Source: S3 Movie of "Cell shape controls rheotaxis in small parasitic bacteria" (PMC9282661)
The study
The authors film small wall-less bacteria that glide over glass in a flow chamber connected to a syringe pump, and test how controlled fluid flow affects their movement. Mycoplasma pneumoniae was already known to adhere and glide by a membrane protrusion at one cell end, the attachment organelle.

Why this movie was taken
The host airway carries a flow of viscous mucus, so the flow test was repeated in thickened fluid. Wild-type M. pneumoniae (strain M129) is in buffer with horse serum and 0.25% methylcellulose, which raises viscosity. Phase contrast, one panel, no fluorescent marker; cells are dark on grey. Flow at 1.0 mm/s is applied from the right side of the image starting at 30 s; a blue "Flow ON" label is printed in the last frame. The printed clock, read as min:s, runs from 00:00 to 01:28, about 1 s per frame. Field 80 × 60 µm (about 0.1 µm per pixel). M. pneumoniae experiments were done at 30°C unless stated otherwise.

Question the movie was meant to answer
In a viscous fluid, do the position, orientation or movement of the cells change when flow is applied, and if so, how and when?

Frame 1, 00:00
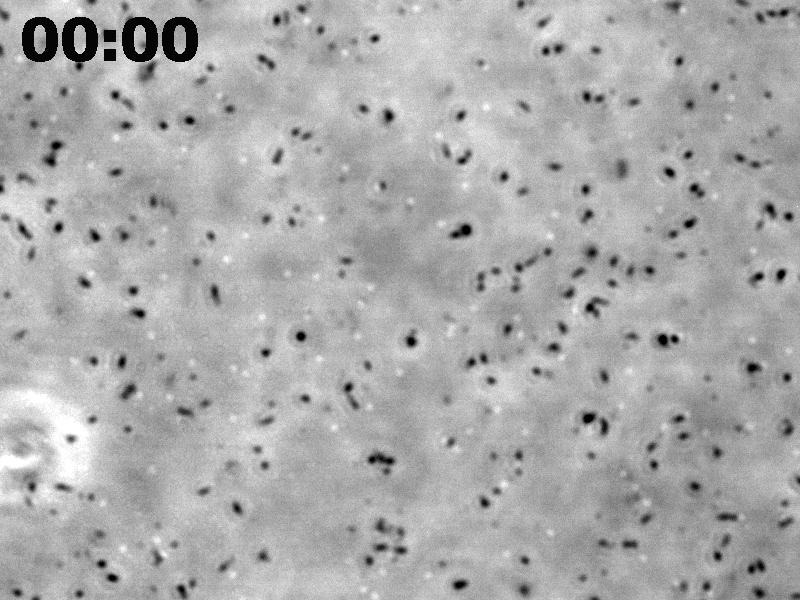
Mycoplasma pneumoniae cells, small wall-less bacteria, have settled on glass in still, thickened fluid. From other work, each cell carries a membrane protrusion at one pole, the attachment organelle, whose surface adhesin complexes (P1 with P40/P90) bind sialylated sugars. Here serum glycoproteins adsorbed to the glass probably supply those sugars. Repeated binding, pulling and release, driven by the organelle's internal machinery, is thought to move the cell organelle-first, while the rest of the body trails. The lack of a rigid wall leaves that body flexible.

That one-ended grip makes flow a telling test. Drag on a body held at its front could swing it downstream and turn the organelle upstream, or it could slow the cell, carry it along or tear it off. Methylcellulose raises the drag at a given flow speed, as airway mucus would.

Before flow, the cells show no obvious shared orientation: elongated ones, roughly 1–2 µm long, lie at many angles, among compact dots and small clusters. Most are sharp and dark, consistent with lying at the glass; fainter ones may be slightly above it. The organelle is not resolved clearly enough to tell front from rear, and one frame cannot show which cells are gliding.

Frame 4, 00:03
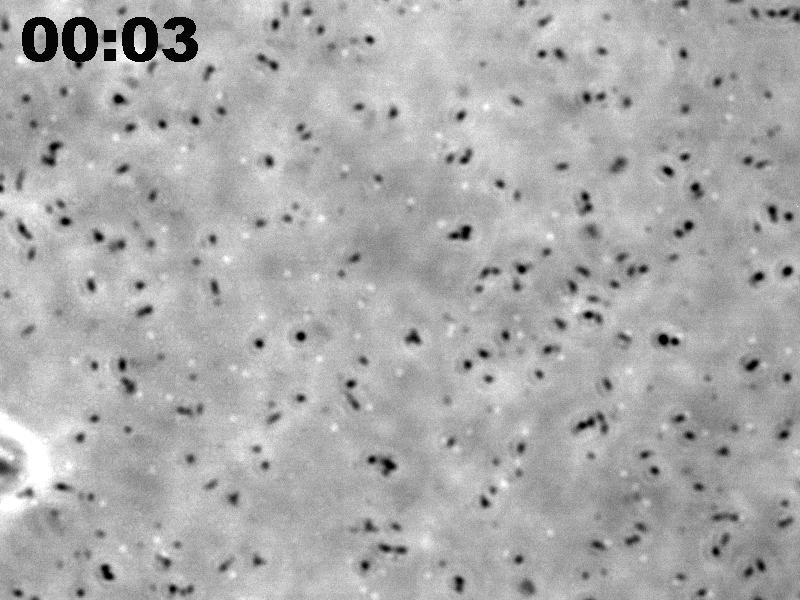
Many cells are gliding before any pump-driven flow begins, so their attachment organelles are probably already cycling through binding, pulling and release. Several cells shift by roughly 0.5–1 µm in 3 s, a few tenths of a micrometre per second, without a shared direction: neighbours move left, right or obliquely, while other cells and clusters stay in place. Stationary neighbours and divergent paths argue against bulk drift as the main cause. Steady shifts along a consistent path also look more like propulsion than Brownian jiggling. Thickened fluid therefore does not stall the motor.

Some cells also pivot as they go, as expected if a leading organelle steers a flexible trailing body. Stationary cells may be bound without productive stepping.

Not everything is gripping the glass. A large body slides out to the left, and a faint cell seems to drift several micrometres before sharpening, perhaps on reaching the surface. The fluid may thus not be perfectly still, refining the earlier description.

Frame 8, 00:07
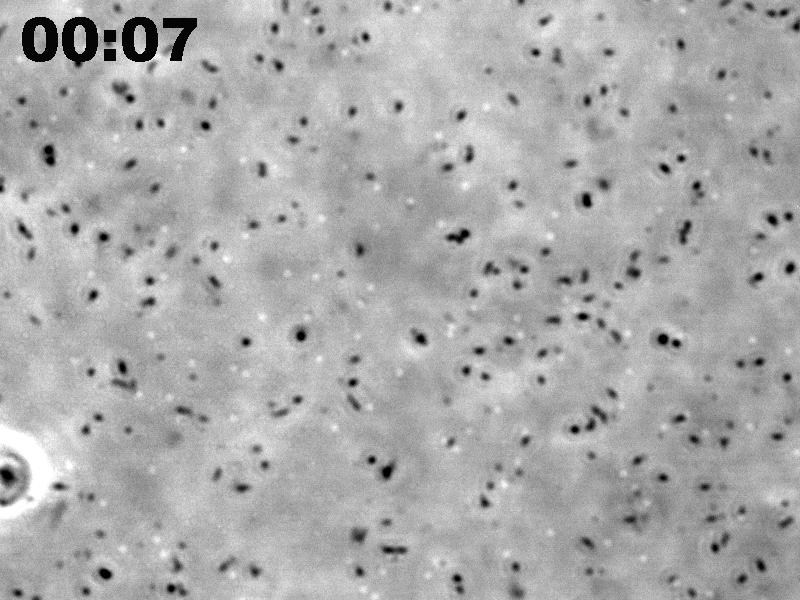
The cells keep gliding independently, each on its own heading, so this stretch works as a pre-flow baseline. One compact cell left of centre advances in nearly even steps for about 1.3 µm in 4 s (roughly 0.3 µm/s), passing a large round cell that stays put. Below it, another cell travels about as far the opposite way and turns from compact to elongated along its path, as expected if the body is drawn in behind a leading organelle. Such continuous progress suggests many adhesin bonds cycling out of step, so that some always hold.

Groups also rearrange: a loose trio tightens while a chain loosens, so at least some contacts look transient rather than firm adhesions.

A faint, out-of-focus cell, probably in suspension, wanders back and forth instead of advancing. The large body returned and then wavered by about 1 µm, so it did not slide away as I said, which weakens the case for steady fluid drift.

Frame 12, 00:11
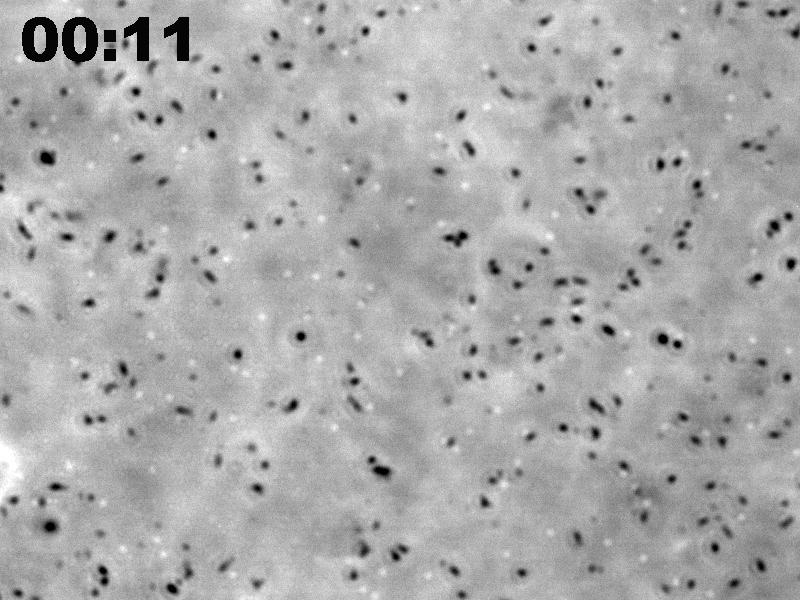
The cells still glide on separate headings, and some now show that the path itself can bend. The compact cell passing the stationary round one keeps going for another 1.5 µm or so in 4 s, but curves downward and lengthens its steps from about 0.3 to 0.5 µm per second. Its organelle probably rebinds off-axis, with nothing imposed from outside to steer it.

Contacts form and break within seconds. An elongated cell left of centre closes on a compact neighbour until they touch, while a dark body right of centre opens into two cells. That is far too fast for division, so these were probably two cells already lying together.

Near the lower left, a blurred cell sharpens and darkens, consistent with settling from suspension toward the glass. The large body does now leave the field, reversing my last correction, yet adjacent cells hold position, so it moves independently of them. No common orientation has appeared before flow.

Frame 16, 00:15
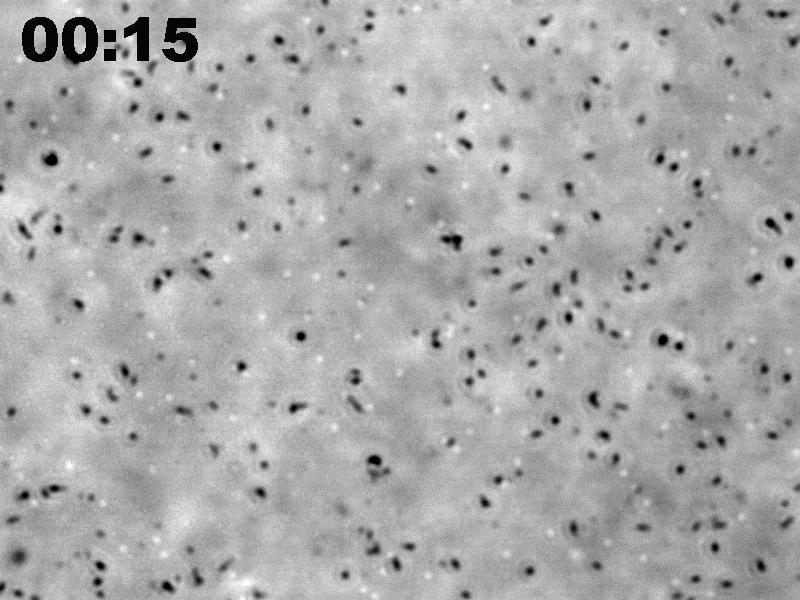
The cells go on gliding on independent headings in still fluid, and the grip differs from cell to cell. A compact cell beside the stationary round one advances about 1.3 µm in 4 s in small, even steps, while the round cell does not move, so bulk drift cannot account for the advance.

Adhesion can also fail to take hold. The dark cell at the lower left, which I read as settling, blurs within a second and is carried roughly 4 µm away, still out of focus. It probably approached the glass without forming lasting bonds, or lost the few it had.

Contacts keep turning over: the trio above centre right separates, while near the lower left a small cell moves up against a stationary elongated one. Nearby, a dark body bends into a hook, consistent with a flexible wall-less cell whose front turns before its rear, although two overlapping cells could look the same. Headings remain mixed, so the baseline still shows no shared orientation.

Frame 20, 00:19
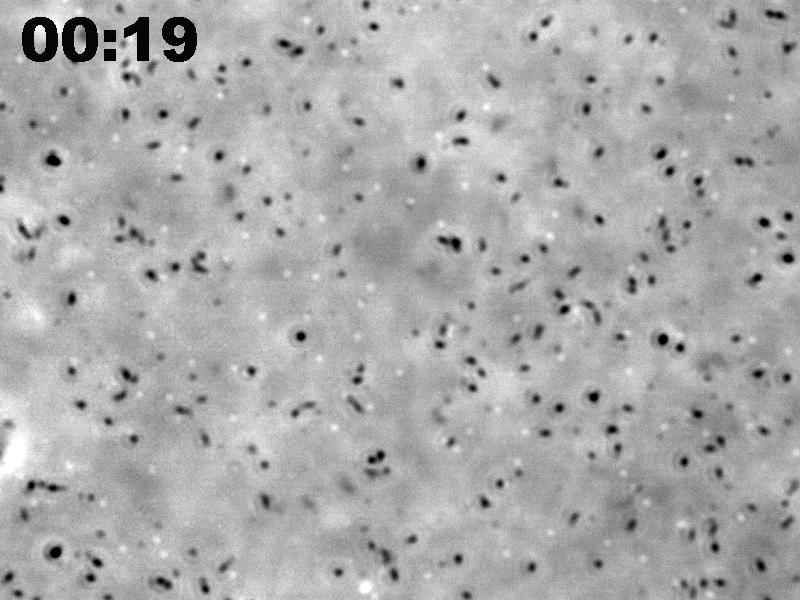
The gliders keep to their own headings, but some of those headings are now swinging right round. The compact cell below and to the left of the still-stationary round one covers about 1.2 µm in 4 s at roughly 0.3 µm per second, and it now runs rightward, opposite to its heading at 00:03. It has therefore steered through about half a circle some 3 µm across without stopping, so its motor is steady while its steering is persistently biased to one side. A slight, fixed asymmetry of the gripping organelle or of the trailing body would probably do this. Below it, an elongated cell travels about as far, mostly downward, and swings its long axis toward its path, as expected if a leading organelle pulls a flexible body into line. Another cell nearby, bent like an arch, also fits a flexible body, though overlap could mimic it.

Attachment may be a matter of repeated tries. At the lower left, a blurred cell shifts a few micrometres, sharpens by 00:18 and then barely moves for a second. If it is the same cell I described as carried off, that failed contact was only temporary; a second settling cell is also possible.

Contacts still turn over: a chain at the lower left closes up, while a dark body below centre opens into two cells. With no shared direction or orientation, the pre-flow baseline holds.

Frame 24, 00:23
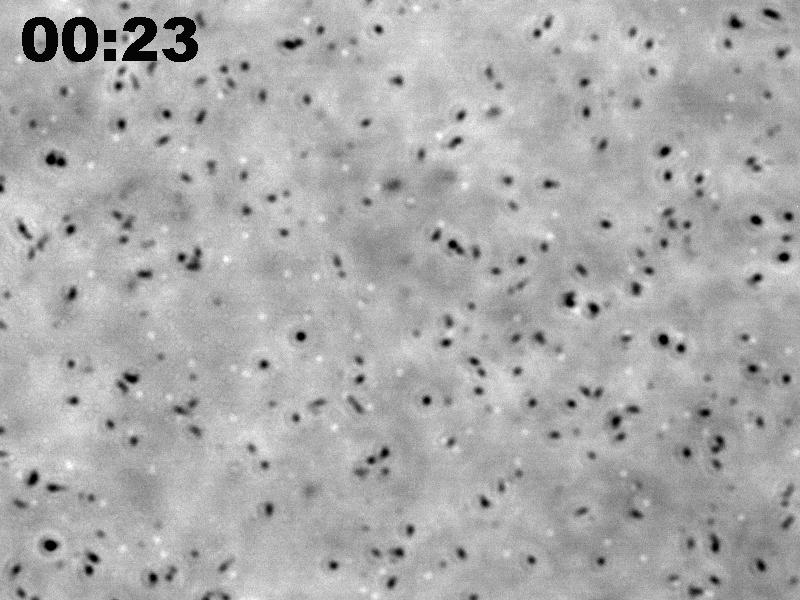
The cells keep gliding on mixed headings, while single cells probably leave and reach the glass even before flow is applied. Above centre, a dark body blurs and comes apart within about 2 s: a small sharp cell stays near the original spot while a blurred one wanders 3–4 µm away. Most likely two cells lay together and only one kept its adhesin bonds, so the loose one diffused off. Below centre, a faint blurred cell gives way to a sharp one, consistent with a new attachment.

Bound cells remain productive: a compact cell left of the still-motionless round one advances about 1.4 µm in 4 s, roughly 0.35 µm/s.

Neighbours keep regrouping. A dark cell at the upper left opens into two, and the lower-left chain parts as two of its members merge into one compact body. The arched cell right of centre rounds up, which fits a flexible body, though overlapping cells remain possible. No shared orientation has emerged.

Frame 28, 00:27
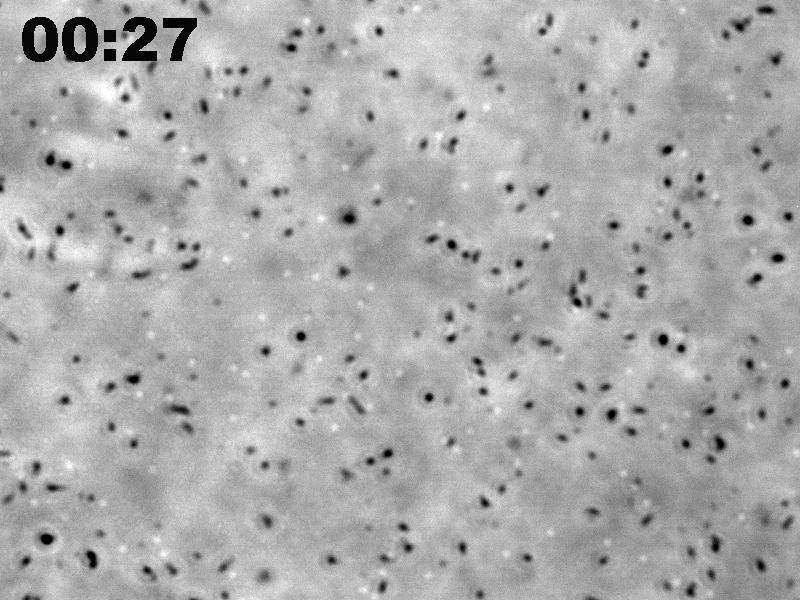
Many cells turn out to glide in loops, so in still fluid their motors carry them round without taking them far. The compact cell left of the motionless round one is back within about half a micrometre of where it started at 00:00, after roughly 9.5 µm of continuous gliding at about 0.35 µm per second round a loop some 3 µm wide. It is not alone: of the cells that glide steadily through this baseline, about a quarter have turned through more than 270°, some one way and some the other. Opposite senses rule out a swirl in the fluid; a cell-specific bias in how the organelle rebinds is the likelier cause. This one is among the fastest, since the typical cell makes only about 0.13 µm per second and nearly a third barely move.

Neighbours continue to separate and regroup. Left of centre, a tight group opens over 4 s into two compact cells above a longer, curved one, as cells pulling along different paths would produce; near the lower left, two cells close into a single body.

New arrivals probably continue: a dark, bulky body above centre is blurred at 00:26 and clearer by 00:27, consistent with a cell or small cluster nearing the glass, though not proof of binding. Elongated bound cells still lie at mixed angles, so the baseline holds.

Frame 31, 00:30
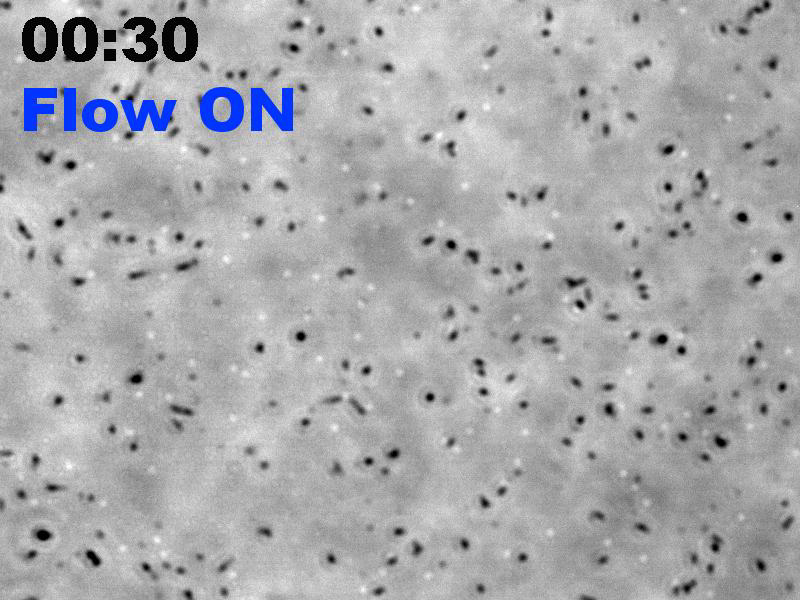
The flow label has just come on, and the cells bound to the glass hold on. From 00:29 to 00:30 none of the sharp cells is seen to jump downstream (leftward), and elongated ones still lie at mixed angles. This first frame is probably too early to judge reorientation: if a body pivots around its gripping organelle, thick fluid could slow the swing. The motionless round cell stays put, while the compact cell to its left has moved on by about 0.7 µm over 3 s, roughly its earlier pace.

Unattached cells may respond first. Several blurred bodies present at 00:29 are missing at 00:30, as expected if flow sweeps away cells without adhesin bonds. At 1 mm/s, a cell would cross the field in under 0.1 s, although drifting out of focus could also explain a loss.

The bulky body I thought was nearing the glass did not settle: it wavered, and only small, fainter cells remain near there.

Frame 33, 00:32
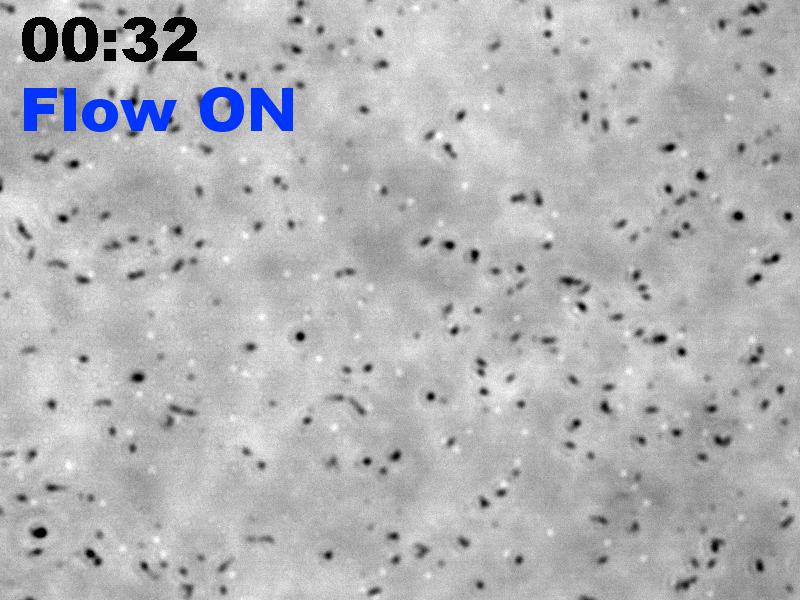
Some bound cells are beginning to line up with the flow while keeping their grip on the glass. Near the left edge, a short, steep body becomes oblique at 00:31 and nearly horizontal at 00:32; a compact cell below centre and several others also lengthen along the flow axis. Drag probably swings each flexible body around its anchored attachment organelle, and the roughly 2 s turn fits the delay I suggested for thick fluid. Gliding turns could look the same one cell at a time, and many neighbours still lie steep or oblique, so alignment is partial.

The flow does not carry the bound population along: the round cell stays put, and some cells at the left creep about 0.5 µm upstream while others move downstream. The compact cell left of the round one lengthens and advances about 1 µm downstream, slightly faster than before, perhaps helped by drag. A blurred cell above centre disappears, consistent with an unbound cell being washed away. Which pole faces upstream is still unresolved.

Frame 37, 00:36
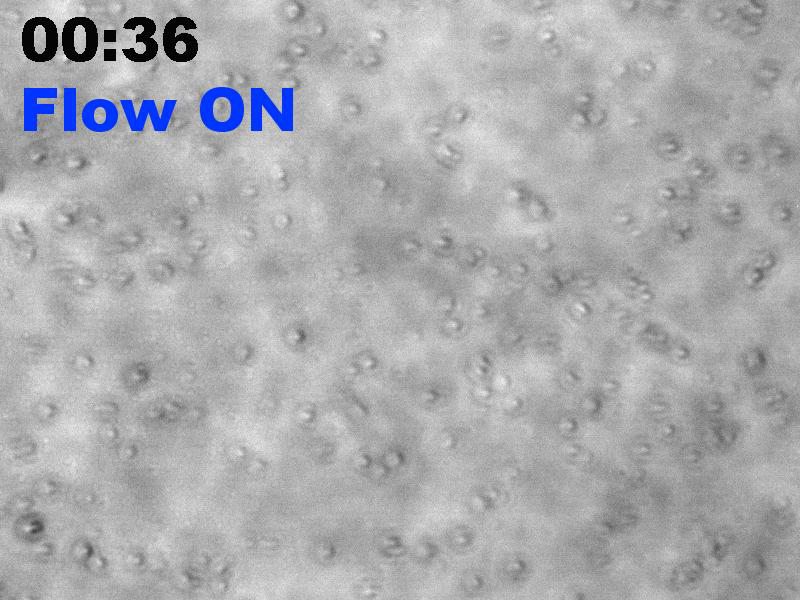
The bound cells keep their hold through the first 6 s of flow, so their adhesin bonds, probably renewed as the organelle steps, withstand the added drag of the thickened fluid. The overall pattern of cells and small groups survives: the round cell stays within about half a micrometre of its place, and the trio below centre is still together. Nothing suggests mass detachment or rapid downstream transport.

Alignment is real but only partial while the cells are still sharp. From 00:32 to 00:34 a little over half of the clearly elongated cells lie within 30° of the flow axis, against a little over a third before flow, and cells lying across the flow become scarcer. The share hardly changes over these seconds, and right of centre a V-shaped body persists among oblique neighbours. Gliding up to 00:33 is about as fast as before flow, roughly 0.1 µm per second for a typical cell. The drag on the cells may therefore still be building, or many bodies may be gripped too broadly to swing at once. A curved body nearby lengthens, probably neighbours being drawn apart along the flow.

The population turns pale and then ring-like together between 00:34 and 00:36. That is focus loss, probably because pumping pressure bends or shifts the chamber glass, rather than lysis or lift-off, and it leaves orientation unreadable by 00:36.

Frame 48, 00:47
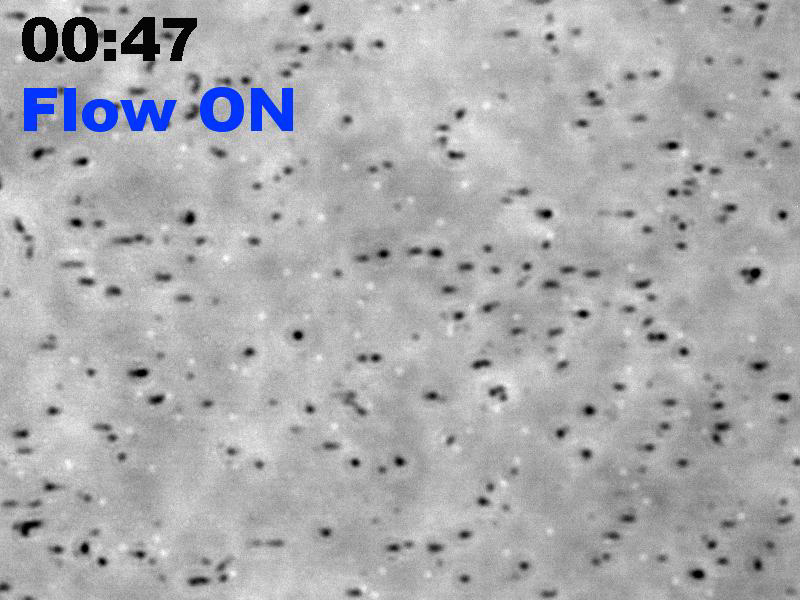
The flow now orders the whole population: cells swing into line, slow down and begin to work upstream. As focus returns at 00:37, nearly four in five clearly elongated cells lie within 30° of the flow axis, and once the image sharpens again at 00:46, after a softer spell, more than nine in ten do. Drag probably keeps the flexible rear downstream of the anchored attachment organelle. Near the right edge, a steep, dark group rearranges by about 00:42, leaving its smaller part downstream of its larger one.

The gliding that looped in all directions has collapsed. A typical cell now moves at less than half its pre-flow pace of about 0.13 µm per second. Several aligned cells right of centre creep upstream by about 0.4–0.8 µm over 9 s, while the motionless round cell still holds its place. Drag cannot push a cell upstream, so the motor is probably stepping against the load; in other work, load from optical tweezers shortens this organism's propulsion steps (PMC8498583). Some cells stay put, and at least one drifts downstream, so the response is uneven.

Motility still regroups cells: a loose foursome below centre closes into a tight cluster. The number of bound cells is about the same as before flow, so they are neither lysed nor torn off.

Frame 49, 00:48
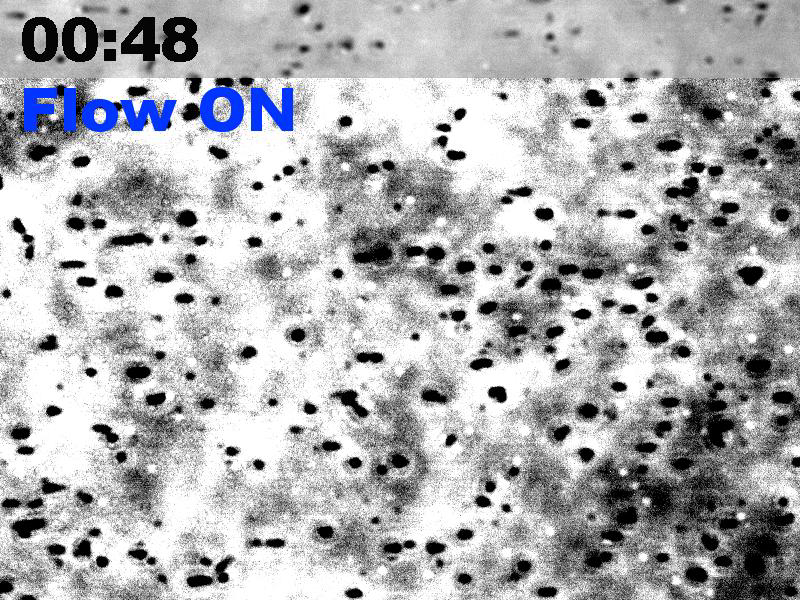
The bound cells keep their grip and their places over this second, so nothing in the system visibly changes. The motionless round cell stays where it was, the elongated cells right of centre still lie mostly along the flow axis, and a minority stay oblique, with no sign of a wave of detachment. The sudden blackening and apparent swelling come from an abrupt jump in image contrast, which leaves the top strip unaffected, not from cell growth, lysis or clumping. It makes close neighbours such as the touching pair right of centre look fused, and it brings out faint cells already present at 00:47, so these are neither fusions nor new arrivals.

At the upstream creep I estimated, under 0.1 µm/s, a cell would move only about one pixel in this time. This frame therefore cannot confirm or weaken that motion, but it does fit adhesion that continues to resist drag after about 18 s of flow.

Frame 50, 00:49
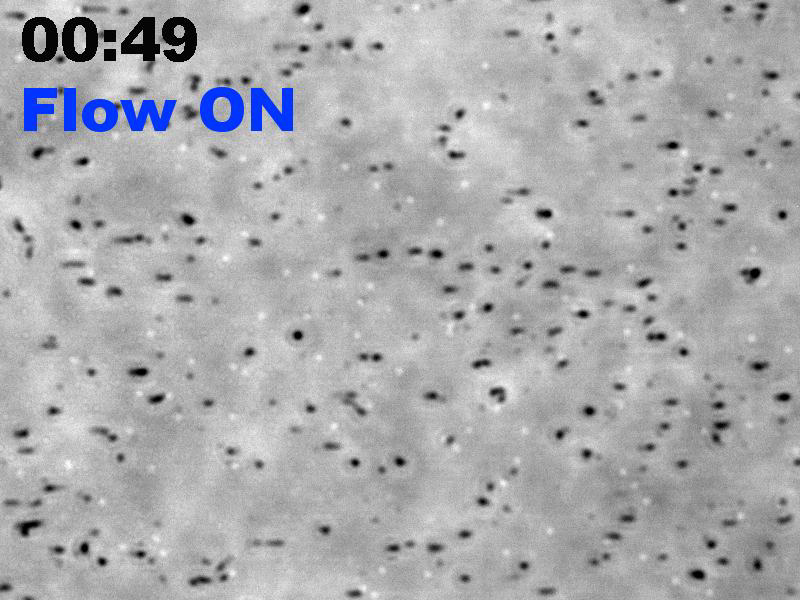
The bound cells keep their grip and their flow-aligned posture for another second, with no visible detachment or new turning. With contrast back to normal, the cells return to their former size at the same places, which confirms that nothing swelled or lysed at 00:48. The touching pair right of centre again shows two bodies lying along the flow, and the steep group near the right edge separates into distinct cells, so neither had fused.

The motionless round cell holds its place. Most elongated cells still lie along the flow axis, as expected if steady drag keeps each flexible body trailing from its anchored organelle, but a few remain oblique and one hooked body below centre stays curved. Some cells have a dark part with a paler extension, downstream in one and obliquely upstream in another. Such an extension could be the thin organelle, a trailing tail or a neighbour, so polarity stays unresolved. One second is too short to test the slow upstream creep.

